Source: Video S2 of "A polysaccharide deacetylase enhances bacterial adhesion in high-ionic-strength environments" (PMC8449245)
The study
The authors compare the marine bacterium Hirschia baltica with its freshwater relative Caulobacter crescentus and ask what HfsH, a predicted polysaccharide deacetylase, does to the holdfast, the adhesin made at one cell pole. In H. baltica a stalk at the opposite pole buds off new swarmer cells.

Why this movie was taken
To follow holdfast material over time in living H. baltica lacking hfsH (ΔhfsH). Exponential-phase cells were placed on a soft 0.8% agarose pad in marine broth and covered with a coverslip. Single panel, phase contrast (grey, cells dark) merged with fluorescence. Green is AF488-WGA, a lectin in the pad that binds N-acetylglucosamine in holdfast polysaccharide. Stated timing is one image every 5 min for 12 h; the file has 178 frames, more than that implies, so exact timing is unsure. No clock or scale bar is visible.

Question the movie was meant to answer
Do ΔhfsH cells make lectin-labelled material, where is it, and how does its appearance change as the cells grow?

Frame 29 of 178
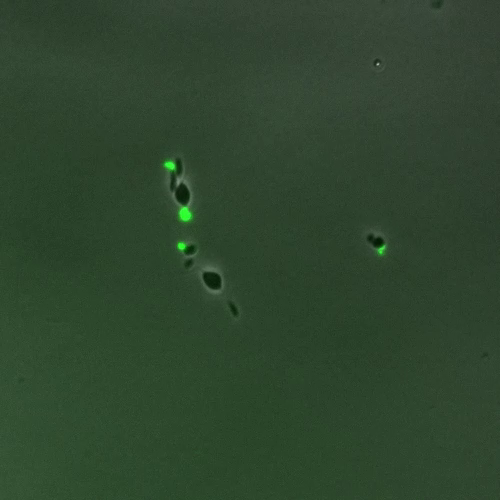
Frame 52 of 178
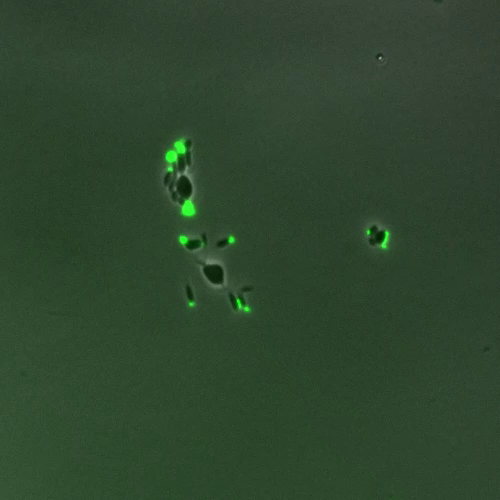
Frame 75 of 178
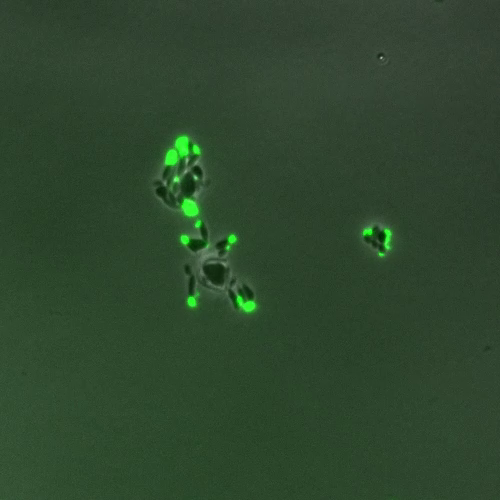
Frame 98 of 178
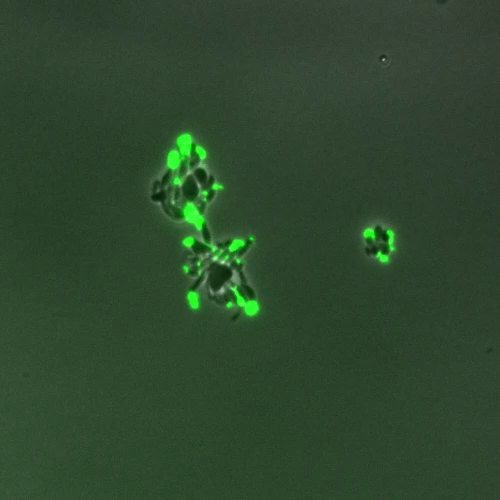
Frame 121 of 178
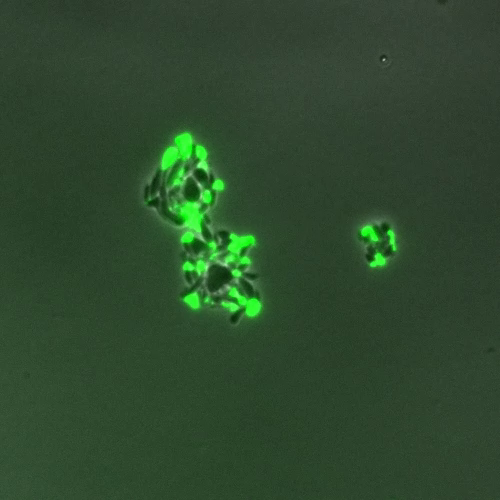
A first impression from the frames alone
A long looping extension may break up into a burst of rods around the large cell. Frames: an extension lengthens along the cell from about frame 56, curved bands lie around the body by frames 71 to 76, and between about frames 81 and 97 many short rods appear around it. A row of small WGA foci lies along its upper edge as the bands become discontinuous. Known: Hirschia normally makes one bud at a time at a stalk tip. Inference: an elongated bud or filament may have wrapped the mother and then divided at several places, each segment starting its own holdfast. Crowded normal budding by the neighbours could give the same picture.

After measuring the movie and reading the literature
Curved bands around mother: mostly crowded budding
The loop that seems to wrap a large budding bacterium and shatter into rods is at least three separate outgrowths appearing at different times; one was followed into a single rod, none was seen breaking into many, and one may pinch once.

What could not be done comes first: the rods cannot all be traced. Of about 12 new elements between frames 65 and 91, I can name an origin for 4.

Hirschia baltica makes single daughters at the tip of a polar stalk. The first reader saw bands curve round a very large cell, then many rods, and asked whether one long bud had wrapped the cell and shattered.

The bands and rods are real. The single loop is not. At least three bands can be told apart. The left one starts at frames 51-52 and lengthens from about 12 to 34 px by frame 70. The top and right ones appear at 67-68 with gaps between. One of the three, the right band, was followed into a single rod that gained its own lectin focus at 93-94. The top one is lost between 79 and 80; the left stays as an arc to about 95.

I tested for pinching with controls. Separate bodies in line give a bright gap in 8 of 8 profiles (prominence 20-52); a single rod 0 of 3. Right and top bands give 1 of 7 and 2 of 7, all weak. The left band gives a shallow dip in 10 of 12 (4-10), and two dips in only 1 of 12. That goes partly against my reading: a stalk with a bud gave a weak dip in just 1 of 3. So the left band may pinch once, or be two bodies in line, or be distorted by the halo. It does not look like a filament cut at several places.

Single buds appear in turn near both ends of the large cell from about frame 22, and a curved stalk with an end bud hugs the upper cluster's mother. The dark area doubles every 43-44 frames before and during the 'burst', so growth does not jump, although area cannot exclude fragmentation. Lectin foci lie on different rods and start between 82 and 94, but four fall within 85-87.

Wild type and the microfluidic movie are not fair tests. The paper discusses holdfast appearance only; the supplement text adds nothing. H. baltica is described with one to two polar hyphae, and serial budding is documented in Hyphomonas.

Verdict: most likely crowded ordinary budding, about 75%, for this one cell. Cause, strain effect and ownership of the left band are untested. A septum marker would decide.

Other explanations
1. One long bud or filament wraps the mother and divides at several places, giving the burst. For: L is long; about 8 rods unassigned; four lectin foci start within 85-87. Against: 3 separate bands; two dips in only 1 of 12 L profiles; R gives one rod. About 6%.
2. L is one over-long bud that pinches once, or two bodies in line, while the other rods are ordinary. For: dip in 10 of 12 profiles from about frame 60; apparent shortening 78-79. Against: dips 4-10 against 20-52 in separated controls; L also slid along its axis; complete separation never seen; halo could cause it. About 14%; compatible with the best reading for the other rods.
3. Halo fringes or shed membrane. For: low contrast that varies with the halo. Against: L lengthens for about 16 frames, R moves off as a solid rod and gains a focus. About 3%.
4. ΔhfsH effect on division: not testable here.

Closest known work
Nearest: PMC3368421 (opened), H. baltica buds from stalk tips and '1 to 2 hyphae are located polarly'. Same: serial polar budding, possibly at two poles. Differs: no time-lapse, no bands.
PMC6650430 (opened): Hyphomonas mother regenerates the stalk-tip complex after each daughter and starts the next bud. Different species.
PMC10945521 (opened): ΔbacA Hyphomonas makes branched, bulging stalks that divide irregularly; such branches and bulges were not seen here.
PMC8449245 (opened): source.
PMC10294633 (search listing only): multi-site filament division in Bdellovibrio.
Left as new: at most one long bud with a weak dip, unproven.

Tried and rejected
First trace of L cut through the mother at frames 68-76; repeated with the mother masked. Raw-threshold area captured background and was dropped. Component counts merge touching cells. Mother area after frame 90 is unreliable. My earlier statement that L had at most one dip and only at 79-85 was wrong: a check finds shallow dips earlier, so the best explanation was lowered from 88% to about 75%. Stalk plus bud as a demonstrated account of L was withdrawn.

